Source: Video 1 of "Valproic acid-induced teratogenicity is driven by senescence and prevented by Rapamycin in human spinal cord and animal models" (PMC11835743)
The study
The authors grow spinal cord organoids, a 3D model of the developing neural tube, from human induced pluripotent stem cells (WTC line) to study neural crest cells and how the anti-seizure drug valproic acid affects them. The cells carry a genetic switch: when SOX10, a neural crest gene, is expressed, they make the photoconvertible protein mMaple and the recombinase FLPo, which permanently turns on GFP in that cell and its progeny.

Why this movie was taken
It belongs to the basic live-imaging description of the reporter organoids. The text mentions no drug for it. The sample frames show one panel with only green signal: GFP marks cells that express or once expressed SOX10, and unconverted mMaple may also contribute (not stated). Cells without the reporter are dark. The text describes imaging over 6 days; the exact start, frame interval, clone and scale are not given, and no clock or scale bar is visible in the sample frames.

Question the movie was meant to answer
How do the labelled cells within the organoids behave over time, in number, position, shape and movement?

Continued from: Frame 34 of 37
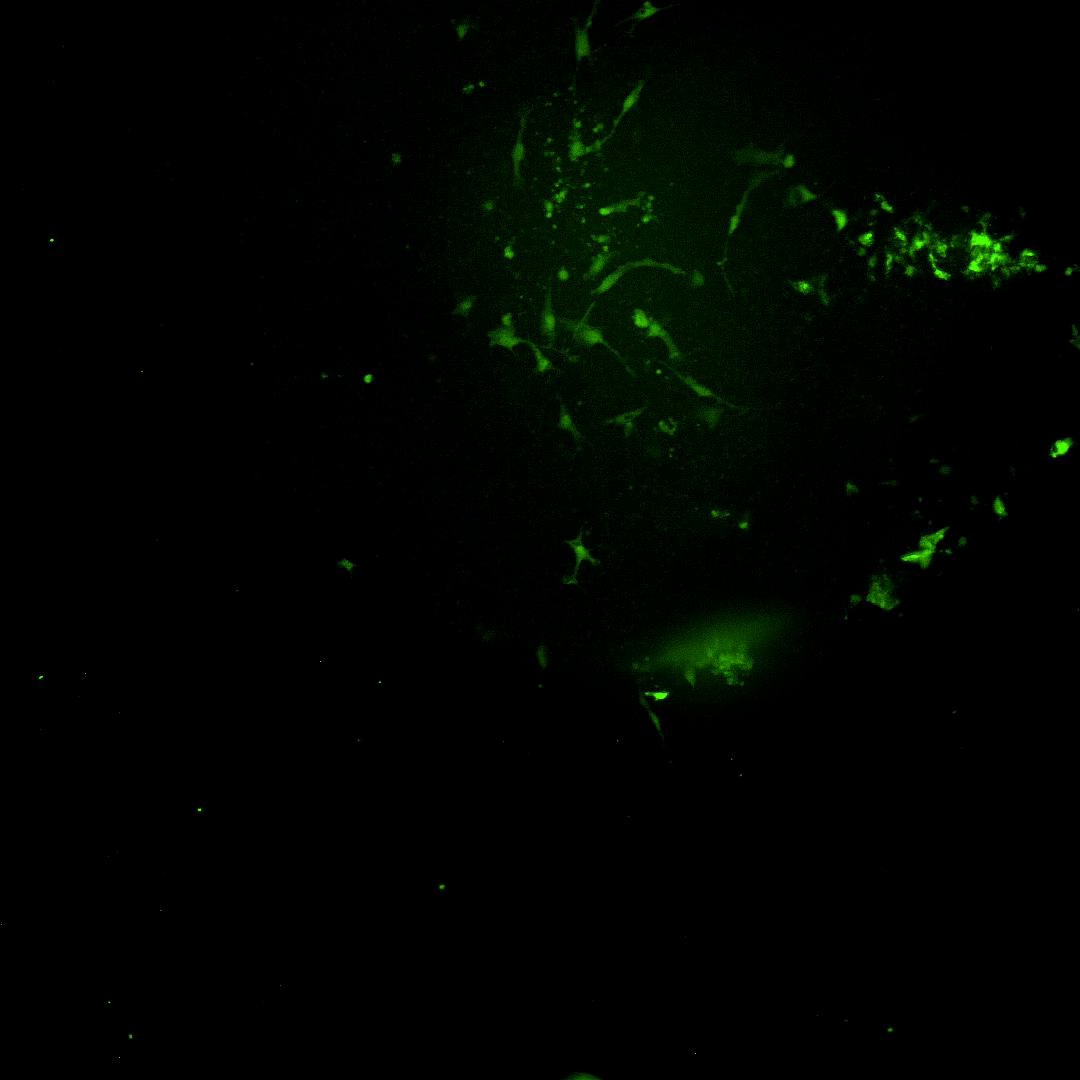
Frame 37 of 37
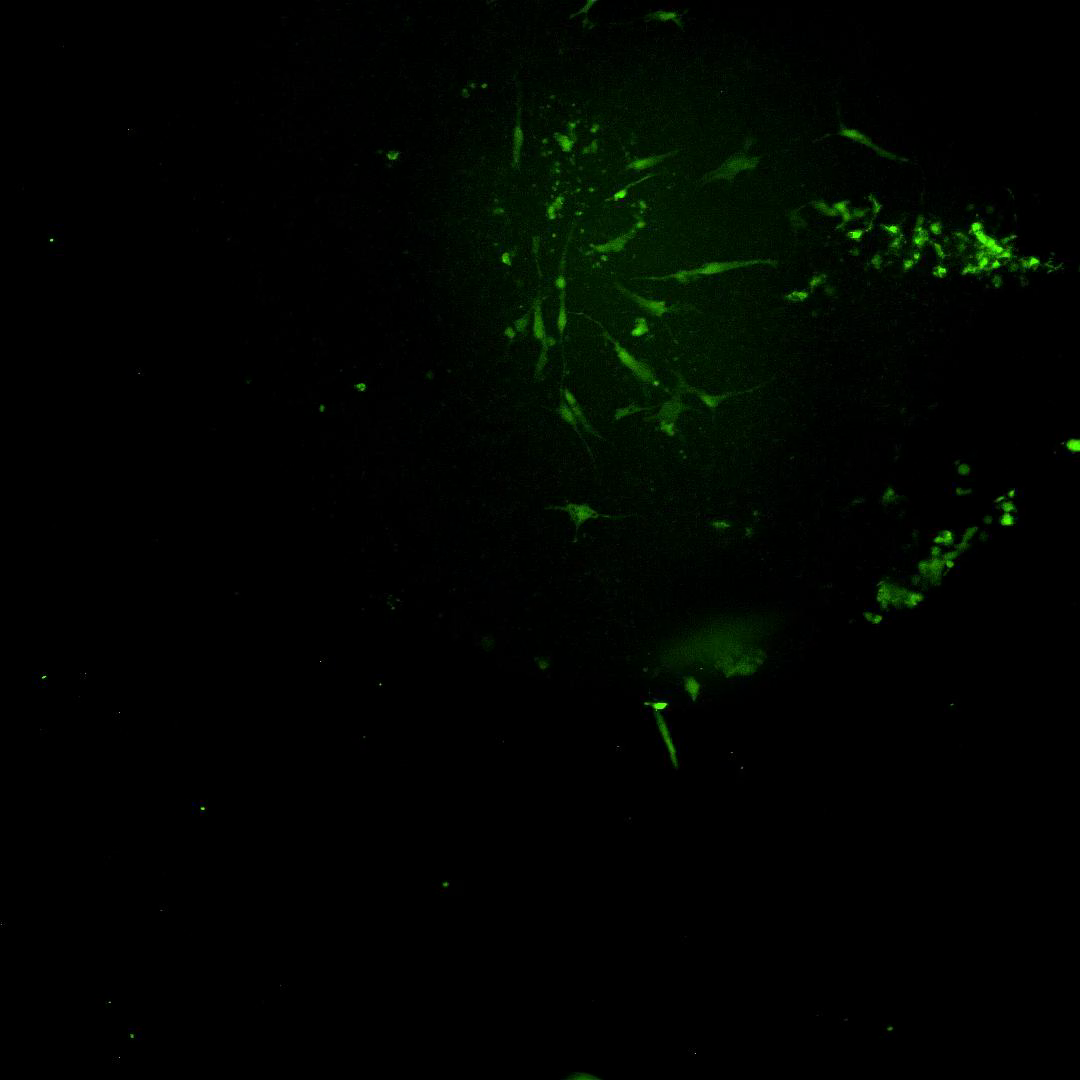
Crest-lineage cells end the movie still migrating, with changeable directions. The long curved cell in the looser patch straightens and advances steadily toward the compact patch, narrowing the gap. Another spindle crosses a spread neighbour and ends along the compact patch's flank, although their overlap leaves identities uncertain. The newly isolated star-shaped cell contracts, re-extends on a new axis and drifts back toward the looser patch, so directed attraction to the third territory is not supported. The first emigrant stays a short, compact bar at that territory's border, barely moving. The spindle beside it lengthens outward as the deeper glow dims. In the companion red-channel movie the bar and the star keep the red signal but this spindle has none, so it is probably neither the emigrant's daughter nor another cell from the looser patch.

Alignment partly returns: the looser patch's spindles now fan out from its speckled core, so the earlier loss of order was temporary. They may be following matrix or avoiding neighbours. The fourth group draws into a denser chain of rounder cells, while an isolated cell becomes faint specks, probably dying.

Overall, the movie shows mesenchymal shape change, reversible migration, probable death and one probable division. New labelled territories appear, but net proliferation remains unproven.

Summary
In these organoids, SOX10 expression makes FLPo, which permanently switches on GFP, so the signal marks crest-lineage cells even after SOX10 falls. At frame 1 the labelled cells are small and numerous, in a loose patch and a compact one. By frames 5-7 some cells probably die, breaking into lasting fragments, while others extend processes. A cell leaves the loose patch by frame 12, travels roughly ten cell lengths in cycles of stretching and contracting, as expected of mesenchymal migration, and nearly stops after frame 27. A diffuse glow beyond the loose patch (frames 9-12) precedes a third labelled territory there (frames 14-21), so labelled tissue coming into focus probably contributes. A fourth group appears between there and the compact patch by frame 23. From frame 23 to the end, cells disperse, reverse and touch briefly, while the compact patch stays clustered. One cell very probably divides at frames 27-30. By frame 37 the loose patch holds fewer, larger, long-processed spindle cells around speckled remains. The frame interval is unknown; 37 frames over six days would mean about four hours each.

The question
The movie answers this partly. Shape and movement are clearest: cells switch between compact, bipolar and branched forms (frames 1, 7, 21, 37) and migrate individually, reversibly and without one shared direction (frames 12, 23-25, 34-37). Position changes too, as the loose patch spreads and sends cells into the gap between the original patches (frames 29-37), while the compact patch largely holds its place. Number is least certain. Resolved bodies in the loose patch fall from roughly 80-100 early (frames 1-12) to 50-70 late (frames 22-37), with fragments still inflating the late count, while labelled groups appear elsewhere. One division is well supported: a rounded cell lengthens and is replaced by two bodies that share its GFP about equally, though one of them soon fragments. One focal view cannot separate death, dispersal and cells leaving focus.

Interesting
First, the two original patches diverge: one opens into solitary spindles while the other stays clustered. They may differ in adhesion, crest maturity or surroundings. In the companion red-channel movie of the same field, probably converted mMaple, the signal lasts in the loose patch but nearly vanishes from the still-bright compact patch, so their reporter history or light exposure also differs. The difference is clear, its cause unknown. Embryonic crest gains contact inhibition through a switch from E- to N-cadherin [PMC4552721], so staining for cadherins, SOX10 and matrix, or perturbing N-cadherin, would test this.

Second, the surviving loose-patch cells become larger and often bipolar. This could be early glial or mesenchymal differentiation, or simply spreading on a new substrate. I am confident of the shape change, but not of fate. Tracking cells and then staining for S100B, PDGFRA and neuronal markers would separate these.

Third, the compact patch and the late groups form an arc around one side of the loose patch (frames 25-37). It may trace an organoid rim where crest cells arise or collect; confidence is low because unlabelled tissue is invisible. The companion movie argues against these groups coming from the loose patch: emigrants keep the red signal, whereas the late groups lack it, apart from unexplained flashes in the third territory (frames 14 and 25) that fade within about two frames. Brightfield or membrane-labelled volume imaging would reveal the boundary and focus effects, and a live SOX10 reporter would distinguish new activation from cells already labelled at depth.

